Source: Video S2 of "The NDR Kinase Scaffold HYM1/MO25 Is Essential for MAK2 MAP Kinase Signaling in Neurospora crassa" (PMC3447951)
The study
The authors work with the filamentous fungus Neurospora crassa. They study HYM1, the fungal relative of the animal protein MO25, and ask how it relates to two kinase pathways, one involved in cell polarity (the NDR kinase COT1) and one in cell-cell communication (the MAP kinase MAK2). They tag the proteins and film where they are in living cells.

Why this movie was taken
It is part of the description of where HYM1 is found in growing hyphae, here during septum (cross-wall) formation. The strain carries HYM1 tagged with GFP at its C-terminus at its own gene locus, under its own promoter, and grows like wild type. The same field is shown in three panels: left, GFP channel (green, HYM1-GFP); middle, FM4-64 (red, dye staining the plasma membrane, including septa); right, merge. Images 15 s apart, 20 frames, printed clock from 0 to 4 min 45 s. Scale bar 10 µm.

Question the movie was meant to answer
Where is HYM1-GFP in the hypha during septum formation, and does its distribution change over time relative to the membrane stain?

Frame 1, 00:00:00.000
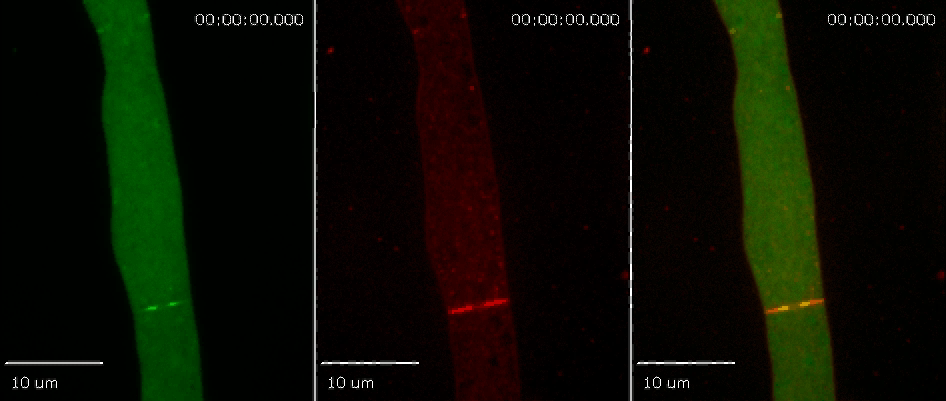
The hypha is a tube of shared cytoplasm, partly divided by septa. In Neurospora a septum forms when a cortical actomyosin ring constricts while plasma membrane and new wall grow inward with it (PMC4011870), leaving a central pore that keeps the compartments connected. HYM1 is an MO25-type protein. In budding yeast its relative binds and activates the germinal-centre-type kinase Kic1, which phosphorylates the NDR kinase Cbk1 (PMC3804511), a relative of COT1. The movie asks whether HYM1 is present where a cross-wall is built and whether it moves as the membrane does.

At the start, most HYM1-GFP is spread through the cytosol, with a smaller pool concentrated at a septum. FM4-64 shows that this septum is well advanced but not finished: its membrane reaches in from both side walls and leaves a central gap of roughly 1 µm. Ascomycete pores are 50 to 500 nm wide (PMC5519613), so the gap is more likely a septum still closing than a mature pore. HYM1 occupies only the inner part, as two short bars flanking the gap, and is weak or absent near the side walls.

Further along the hypha, near the upper end, a pair of cortical spots on opposite walls carries both HYM1 and FM4-64. They could be a ring cut in cross-section at a new septation site, but one frame cannot show this; inward growth would.

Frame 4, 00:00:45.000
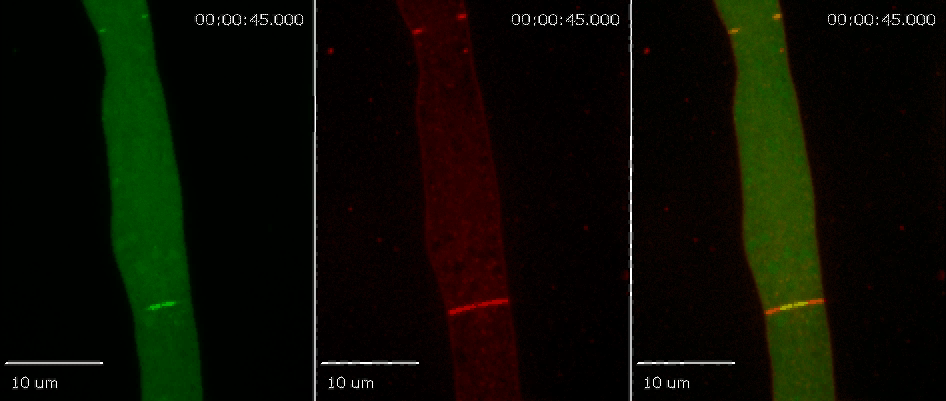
The lower septum is close to finishing its ingrowth. FM4-64 shows its membrane sheets advancing from both sides until the central gap, roughly 1 µm wide at the start, is reduced to a faint dip. HYM1 stays on the inner part of the sheets: its two bars approach each other step by step and almost meet, while the membrane near the side walls carries little. HYM1 therefore appears to travel with the ingrowing edge rather than coat the whole septum, as expected if it is recruited by the constricting ring or the membrane-addition machinery behind it. A pore may remain, since a small one could be below resolution or out of the plane.

At the upper site, the FM4-64 spots brighten and lengthen into short stubs pointing inward. This supports an early septum there. HYM1 is present from near the start of this ingrowth, but its amount hardly changes while the stained membrane more than doubles, and its two spots move inward by only about 0.3 µm each. Ingrowth therefore gets under way on the HYM1 already at the cortex, without a matching new supply.

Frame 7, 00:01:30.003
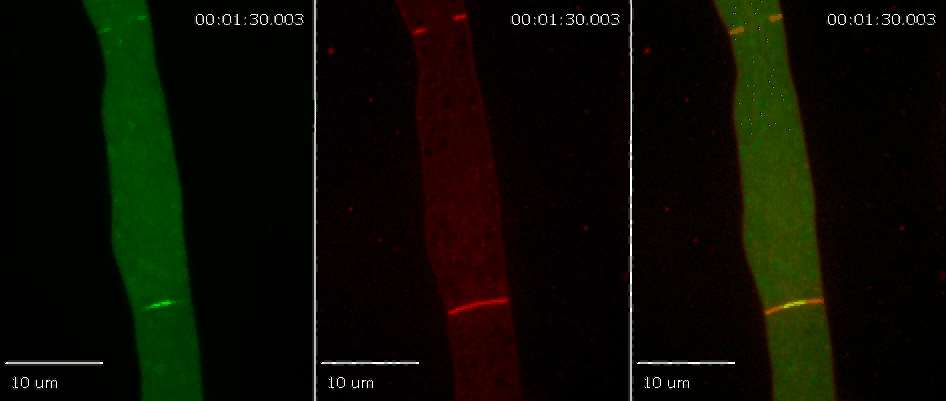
The lower septum has completed its visible membrane: the last faint dip at the middle of the FM4-64 line fills by about 1:00, and the line then stays the same. HYM1 keeps drawing inward after that. Its two bars merge into one streak with only a slight central dip, and the streak shortens from about 2.6 to 2.2 µm as its centre fills. HYM1 therefore does not leave as soon as the membrane closes. It probably gathers around the forming pore, whose opening is not resolved, while wall and membrane are still being added.

At the upper site the septum keeps growing inward. Its FM4-64 stubs lengthen by about 0.3 µm on each side, which strengthens the reading of a young septum. HYM1 moves inward with them by a similar amount and does not fade; if anything its amount rises slightly.

The cytosolic pool dims smoothly in every compartment, by roughly 15% since the start. This is most likely photobleaching, because the loss is similar on both sides of the lower septum. It means that HYM1 is holding or gaining at the septa against a falling background, and the cytosolic change cannot be read as recruitment.

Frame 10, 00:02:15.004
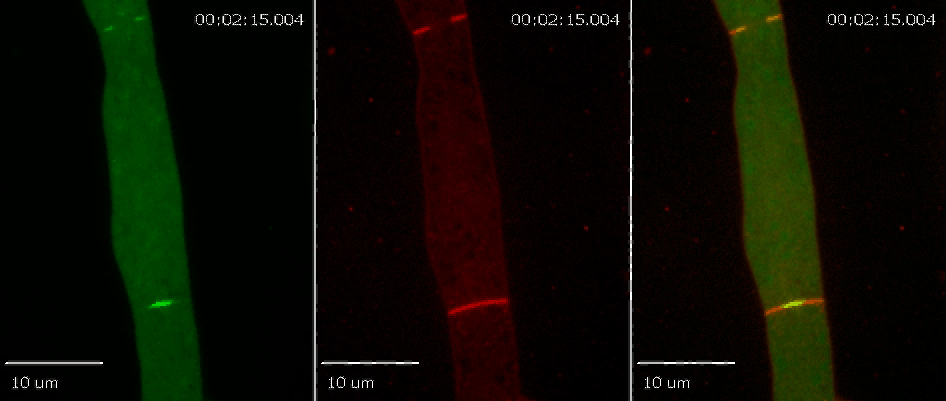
HYM1 is filling in the centre of the lower septum, although the membrane there has stopped changing. The FM4-64 line still spans the hypha, while the central dip in the HYM1 streak nearly disappears and the centre brightens by about a quarter. The outer ends recede only slightly, so the streak is about 2.0 µm long. A ring of fixed content looks brighter in an optical section as it shrinks, so inward gathering of the HYM1 already present can explain much of this; new arrival from the cytosol is possible but not required. The likely centre of this gathering is the forming pore, which is not resolved.

The upper septum keeps growing inward: each FM4-64 stub gains roughly 0.4 µm, narrowing the gap between them to about 2 µm. HYM1 moves with the inner ends and brightens, leaving the membrane nearest the side walls with little signal. It repeats the pattern of the lower septum, so HYM1 appears to follow the advancing edge. In other Neurospora work, formin and the actomyosin ring also keep to this edge (PMC4011870), though no ring marker is shown here.

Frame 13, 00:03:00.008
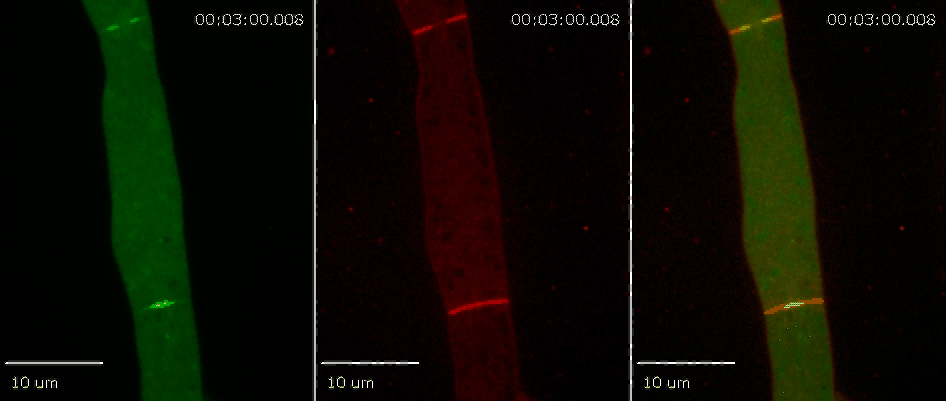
The upper septum keeps closing, with HYM1 still at its advancing edge. Each FM4-64 stub gains roughly another 0.4 µm, about the same as in the previous 45 s, so the gap between them falls from about 2 to 1.3 µm. The paired HYM1 bars move inward with the stubs, brighten, and trail a little way back along them, but stay weak beside the side walls. This septum now resembles the lower one at the start of the movie, so the two probably represent one sequence, offset by about 3 min. A steady advance fits continuous ring constriction coupled to membrane and wall delivery, although neither the ring nor the vesicles are labelled.

At the lower septum, FM4-64 still spans the hypha, and HYM1 remains as a central bar about 2 µm long that does not shorten clearly any further. The gathering toward the centre has therefore slowed or stalled. HYM1 persists at the presumed pore region about 2 min after visible ingrowth ended.

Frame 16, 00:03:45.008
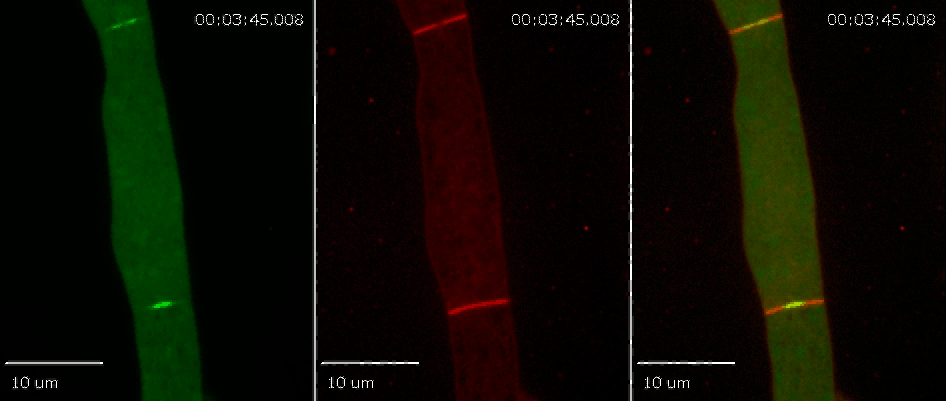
The upper septum has almost completed its visible ingrowth. Its two FM4-64 sheets close the remaining gap of about 1.3 µm and now form a line across the hypha that is still thin at the middle. This is about 3 min after the lower septum reached the same stage, as the proposed offset predicted. A pore too small to resolve could still remain.

HYM1 follows the closing edges until signal bridges its two bars, which are still distinguishable, with peaks 1.8 µm apart. Their outer ends move in less than their inner ends. HYM1 therefore occupies a band over much of the inner septum, extending well behind the leading edge, so "following the edge" was too narrow a description. It resembles the anillin-like protein BUD-4, which covers the inner half of finished Neurospora septa (PMC4011870). HYM1 may be recruited at the edge and lost more slowly behind it, although exchange with the cytosolic pool cannot be judged here.

At the lower septum, HYM1 remains a compact central bar, with at most slight further shortening. The two septa together suggest that HYM1 first spans the inner septum at closure and concentrates centrally afterward, probably around the maturing pore.

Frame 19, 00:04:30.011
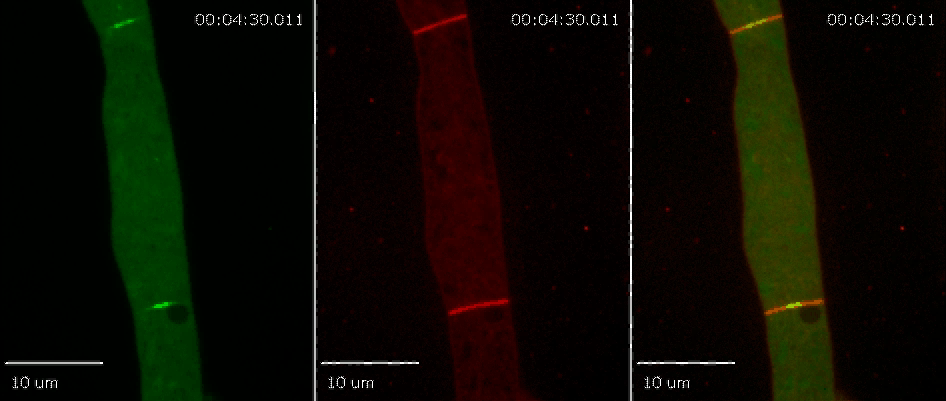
Both septa are now in the post-closure phase. At the upper septum, the thin centre of the FM4-64 line fills in, and the two HYM1 bars draw together into one streak. This streak shortens from about 2.5 to 2.1 µm and brightens at its middle. The lower septum did the same just after its closure, so inward gathering appears to be a shared step. At the lower septum, HYM1 stays as a central bar more than 3 min after visible ingrowth ended, so it outlasts membrane closure. In other Neurospora work, actin-ring proteins such as formin and myosin disappear when the septum is complete (PMC4011870). HYM1's persistence is therefore more consistent with a role in finishing or maintaining the pore region than with being only a ring passenger.

A round body that excludes HYM1 appears at the lower septum, on the side away from the upper septum, between the centre and one side wall. It is faint at 4:00, then clearly outlined, and its visible width grows from about 1.4 to 2 µm between 4:15 and 4:30. It is probably a vacuole or another large organelle that enlarges or moves into the focal plane; FM4-64 gives it no distinct rim, so its identity is open. It is not seen crossing the septum, so it does not tell us whether the pore is open.

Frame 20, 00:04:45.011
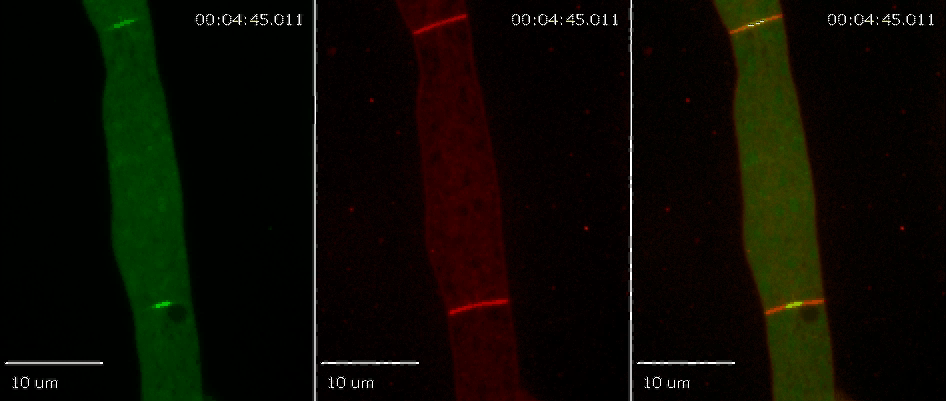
Neither septum changes its arrangement in these last 15 s: both FM4-64 lines stay unbroken and HYM1 stays on their inner parts. HYM1 is slightly dimmer at both septa together, a dip of the size seen between other successive frames, so it is not evidence of release. The upper streak stays short, about 2.2 µm compared with 2.5 to 2.9 µm around closure, so its gathering toward the centre is holding, although its faint outer end comes and goes between frames. The lower septum keeps its short central bar.

The cytoplasm between the septa is still mobile. Small organelles that exclude the dye change their arrangement within one interval, while the larger round body stays against the lower septum, perhaps resting on or held by it. HYM1's stable position amid this movement suggests that it is anchored at the septum, although individual molecules could still exchange with the cytosol.

Over the whole movie, HYM1 is present from early ingrowth, moves inward with the membrane, and outlasts closure. This places it where it could support septum building and pore maturation, but localization alone does not show that it is needed.

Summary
This hypha builds two septa about 30 µm apart, and HYM1 concentrates at both, while most HYM1-GFP stays in the cytosol. In Neurospora, a constricting actomyosin ring accompanies membrane and wall ingrowth (PMC4011870) and a central pore remains; ring and wall are unlabelled here, and no pore is resolved.

The lower septum is already well advanced at 0:00, with HYM1 as two bars flanking a membrane gap of about 1 µm. The membrane closes by about 0:45 to 1:00. The HYM1 bars merge and draw inward, from about 3 µm end to end at 0:00 to 2 µm at 2:15, filling the centre. The central bar that results persists to 4:45.

The upper septum begins as paired cortical spots carrying HYM1 and FM4-64. Its membrane grows inward steadily, by roughly 0.4 µm per side every 45 s, and closes between 3:30 and 4:00. HYM1 moves in with it, brightens from about 1:30 onward, and its two bars join by about 4:15. The two septa therefore show overlapping stages of one sequence, about 3 min apart. The cytosolic signal falls smoothly by about a quarter to a third, most likely from photobleaching.

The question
HYM1-GFP is in the cytosol and at forming septa, and its septal distribution changes relative to the membrane stain. It starts with FM4-64 at the cortex (upper site, 0:00), moves inward with the growing membrane (1:30, 3:00), bridges the middle around closure (3:45) and gathers centrally afterward (4:30). FM4-64 then marks the whole septum, whereas HYM1 covers only the inner part (lower septum, 1:30 to 4:45). The movie answers this clearly for ingrowth and closure. It answers only partly for later stages: central gathering is clear at the lower septum and has only begun at the upper one, the pore is unresolved, and recruitment before membrane ingrowth was not filmed.

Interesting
1. At 4:45 the lower HYM1 bar is still roughly 1.6 to 2 µm long, whereas ascomycete pores are 50 to 500 nm wide (PMC5519613). HYM1 may mark a disc of maturing septum as well as a pore rim, as BUD-4 covers the inner half of finished septa (PMC4011870). I am moderately sure, since blur lengthens the bar. Face-on super-resolution imaging and longer filming would test it.

2. At the upper site, HYM1 stays level from 0:00 to about 1:15 while FM4-64 triples, then rises nearly threefold by 4:30. The HYM1 ring shrinks by a similar factor, and a ring of fixed content would brighten this way in an optical section. Much of the HYM1 may therefore be loaded near the start and concentrated by constriction, with later recruitment adding a smaller part. I am moderately unsure, because bleaching of the septal pool is unknown. Z-stacks with ring and COT1 markers, plus FRAP, would test it. The early presence may also matter for COT1, which in other work is first seen about 40 s after constriction starts (PMC3998894).

3. A round body about 2 µm wide, excluding HYM1, appears beside the lower septum from 4:00, off-centre. A similar body settles and enlarges in the same place, beside the older of two septa, in the paper's MAK2-GFP movie (Video S3). It may be a vacuole growing or trapped against a recently closed septum, and might hinder passage between compartments. Confidence is low; organelle markers and photoactivated cytosolic GFP would test this.

